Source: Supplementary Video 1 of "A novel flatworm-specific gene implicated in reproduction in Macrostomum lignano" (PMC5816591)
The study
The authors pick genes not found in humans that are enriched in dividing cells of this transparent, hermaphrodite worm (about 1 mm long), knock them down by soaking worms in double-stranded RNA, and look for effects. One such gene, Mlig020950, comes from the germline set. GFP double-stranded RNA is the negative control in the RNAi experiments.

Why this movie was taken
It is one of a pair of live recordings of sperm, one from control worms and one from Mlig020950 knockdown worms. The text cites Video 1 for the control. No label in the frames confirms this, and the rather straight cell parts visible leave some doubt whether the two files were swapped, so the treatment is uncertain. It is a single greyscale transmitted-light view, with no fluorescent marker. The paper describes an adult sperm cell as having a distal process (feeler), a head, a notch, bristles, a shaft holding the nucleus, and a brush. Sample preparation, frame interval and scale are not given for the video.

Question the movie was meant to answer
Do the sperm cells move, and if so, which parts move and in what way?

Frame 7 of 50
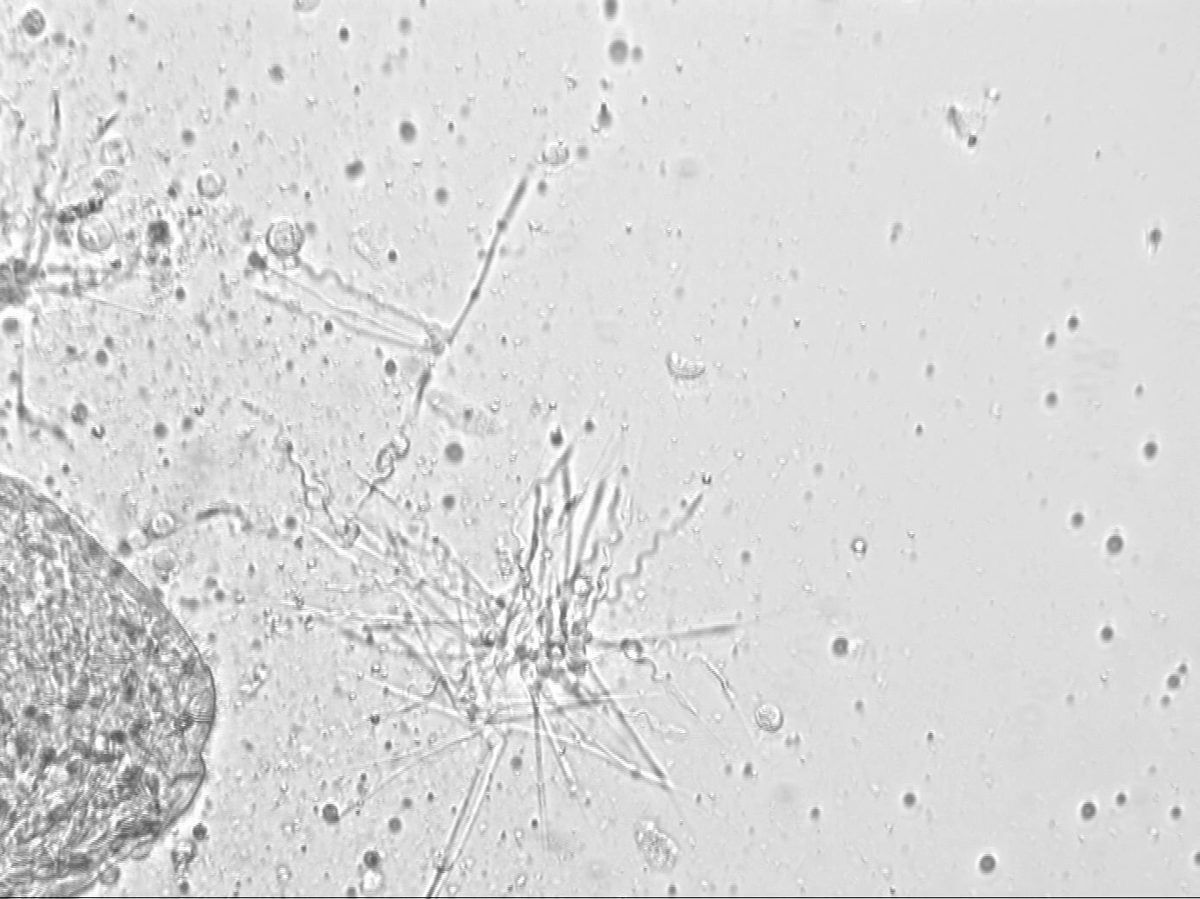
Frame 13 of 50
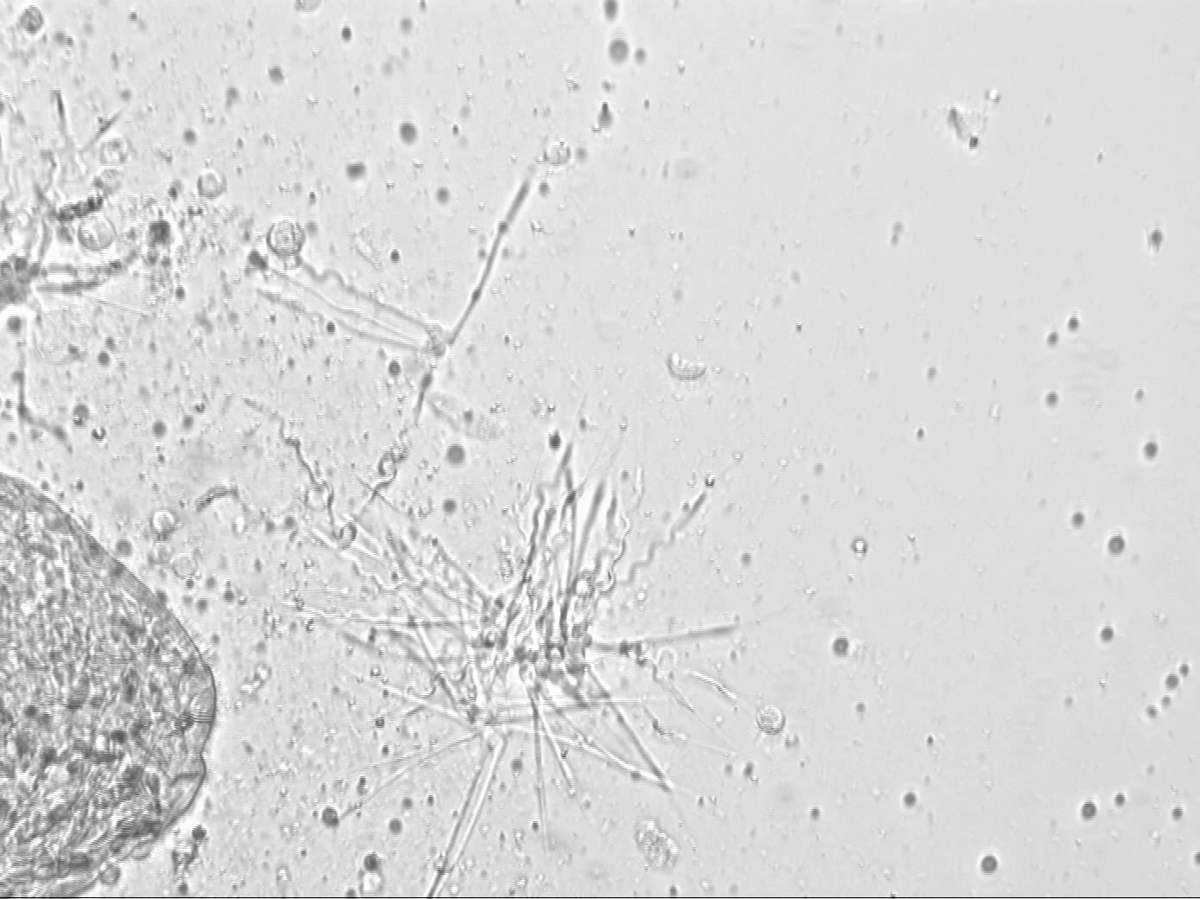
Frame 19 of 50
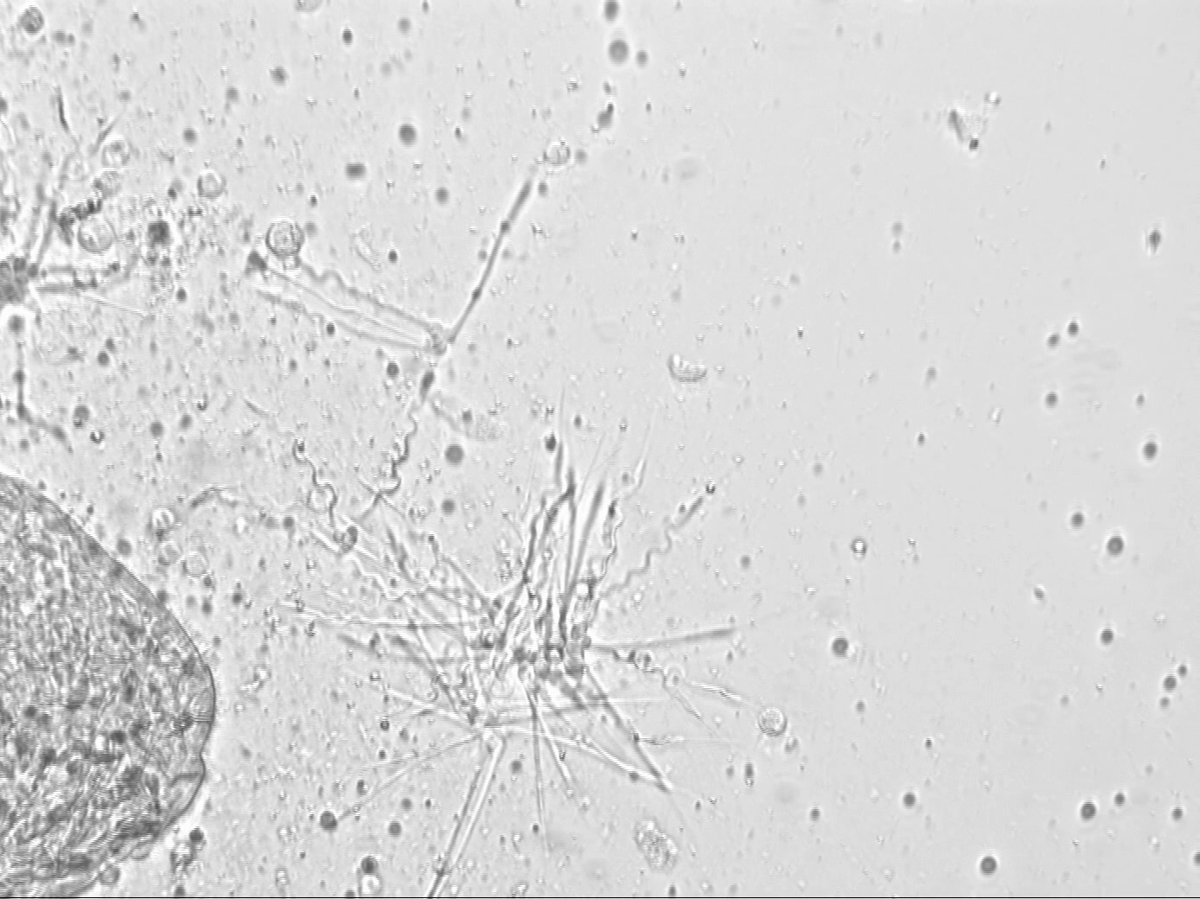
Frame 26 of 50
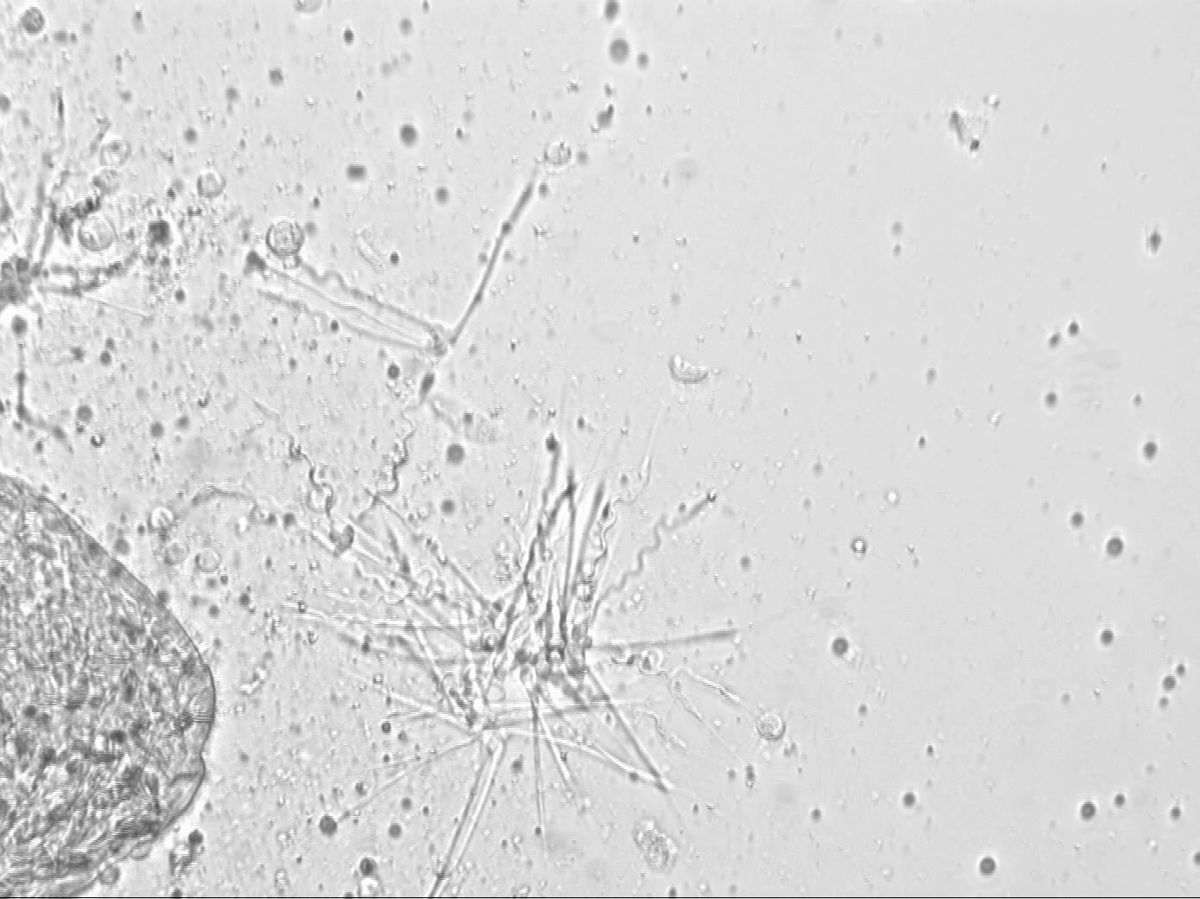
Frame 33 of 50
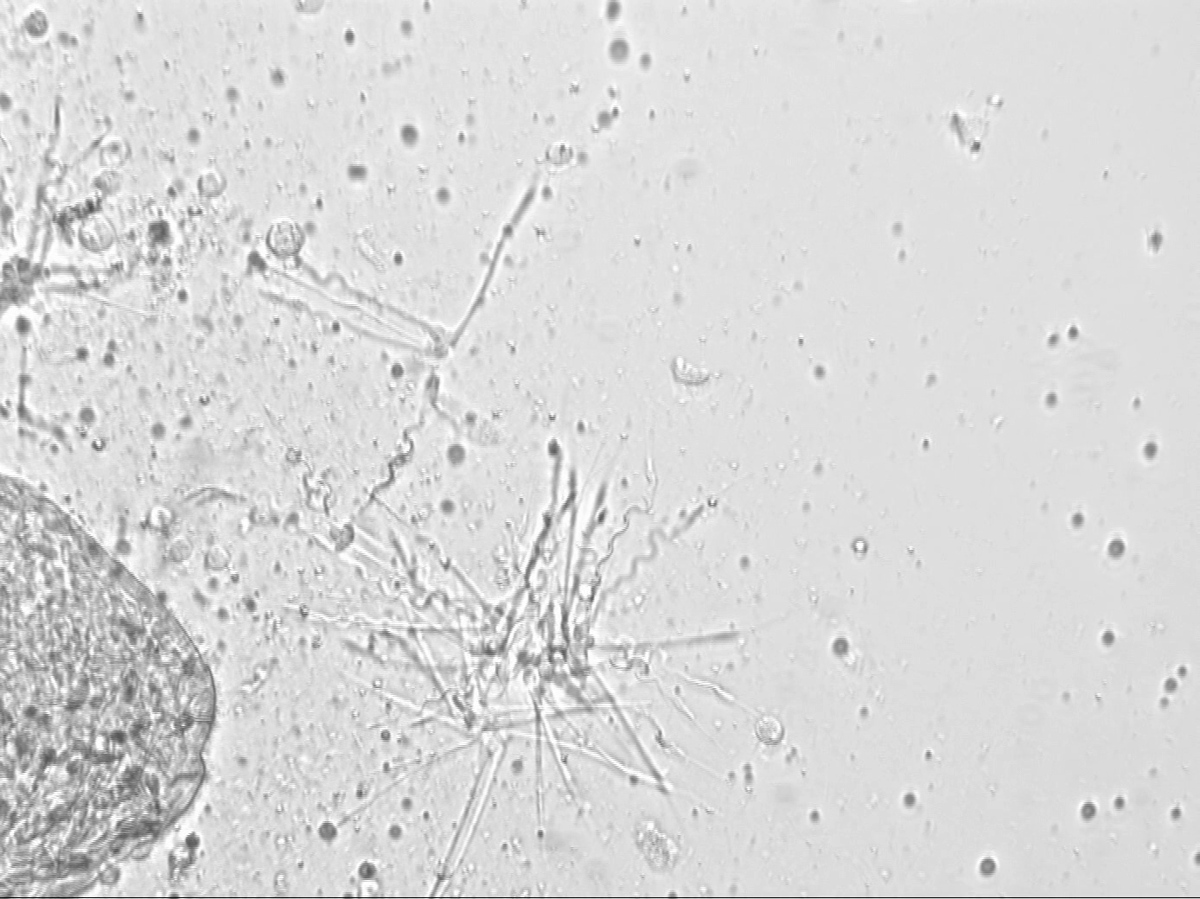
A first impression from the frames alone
Bends form behind a straight tip and travel inward, a tip-to-base wave in a sperm described as lacking a flagellar axoneme. Seen: new bends appear just behind the straight tip and older bends slip stepwise toward the rosette, by about one wavelength according to my notes, while the rosette and the static wavy process at the isolated junction stay put. Other work describes these sperm as having cortical microtubules but no axoneme-driven flagellum. Inference: ordered bending starts near the tip and is probably active. Bulk flow or Brownian motion does not readily give one-way bend transport. A rotating helix seen in projection would look the same, so this could be rotation rather than planar bending.

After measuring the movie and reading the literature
Flatworm sperm bends travel from head, sometimes reverse
In 2 of 5 wavy flatworm sperm examined in one movie, bends ran from behind the head down the shaft for a while; in one of those two they had first run the other way.

Head-to-shaft bend transport is real in the listed cell, but it is shorter than stated and not a one-way rule. Of five wavy sperm examined, two showed it, one of those two also ran the other way, one was static and two were undecided.

No test of energy supply or motors, no 3D imaging and no frame rate is available, so the cause, the mechanism and true speeds are untested.

The outer 'straight tip' is the sperm head, since a feeler appears beyond it late in the movie; the wavy part is the shaft. In curvature kymographs one bend moves from 56 to 106 px behind the head between frames 6 and 33, more than one wavelength, and a new bend follows it. Speed is about 2 px per frame to frame 25, then falls to zero and slightly below. During the stall the head falls back about 29 px, so passive compression may shape the last third.

Drift does not explain the travel: the bend moves about 33 px toward the rosette and debris beside it 5-9 px. The static cell at the junction gives -0.13 +/- 0.29 px per frame. None of three knockdown sperm shows net transport, but their shafts are so straight that this is a weak control.

In the second mobile cell the arch moves toward the head (about 86 to 54 px, frames 14-34). New bends then move away (56 to 70 px, frames 38-44) and stall. The headward phase may come from the cell's moving, coiled base or from tilting; neither was excluded.

Does the wave push the cell? The head advances during head-to-shaft waves in both cells (about 14 and 22 px), but in the first cell the wave also runs for some 18 frames with the head almost still. The evidence is mixed.

Planar bending and a rotating helix are not separated. Brightness lags curvature by a quarter wavelength (r = 0.80), as for a helix, but direction-dependent shading would look the same.

The source paper already states that control sperm undulate in shaft and feeler and cites this movie. PMC8802240 cites Willems et al. 2009 for undulation of the sperm body; I could not open that work. What remains is bend origin, direction, stall and a possible reversal, from few cells in one movie: a modest extension of known behaviour.

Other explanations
1. Rotating helix in projection: about 55%, compatible with activity. For: brightness lag, closed loops in other cells. Against: shading not excluded.
2. Passive compression: likely in A after frame 28, when the head falls back about 29 px with bends in place; about 10% for frames 6-27, when the head is nearly still and the bend travels about 40 px.
3. Dragging by other active sperm or by the attached rosette: about 15% for A, about 40% for C's headward phase, whose coiled base also moves.
4. Drift or flow: about 3% (5-9 px of debris motion against 33 px; static cell flat).
5. Tracing or anchor error: about 5%. A's head anchors were hand-placed and I did not repeat A with a template-tracked head; the laboratory-frame motion does not need the anchor, and C's head was template-tracked.
6. Foreshortening as a cell tilts: about 10% for C's headward phase; not tested.

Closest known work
Nearest: PMC5816591 (opened), the source paper: same movie, states that shaft and feeler undulate. Left as new: where bends start, direction (2 of 5 cells), stall, and reversal (1 of 5). 
PMC8802240 (opened): cites Willems et al. 2009 for 'the undulating movement of the sperm body observed within the antrum'; same motion, no direction in the passages read. Willems et al. 2009 (J Morphol 270:162) was not opened and may describe direction. 
PMC2795745 (opened): sperm 'moving vigorously inside the testis'; no waveform. 
PMC4107727, PMC11948766, PMC9740662 (opened): no match for motility words. 
PMC9536576 (abstract only): tip-to-base waves in trypanosome flagella, axonemal, other organism.

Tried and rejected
Neighbour B (frames 27-50): mostly vertical stripes and an unstable endpoint, no transport claimed. Looping cell with visible bristles: no clear direction in straightened strips. First C trace failed before frame 11; repeated with a template-tracked head. Brightness test for planar versus helix: inconclusive. Wave-driven propulsion as a general claim: rejected, because A's head barely moves in frames 9-27 while the wave runs. Strict one-way transport: rejected. Whole-frame drift is under about 1.3 px. Not run: A with an independently tracked head.

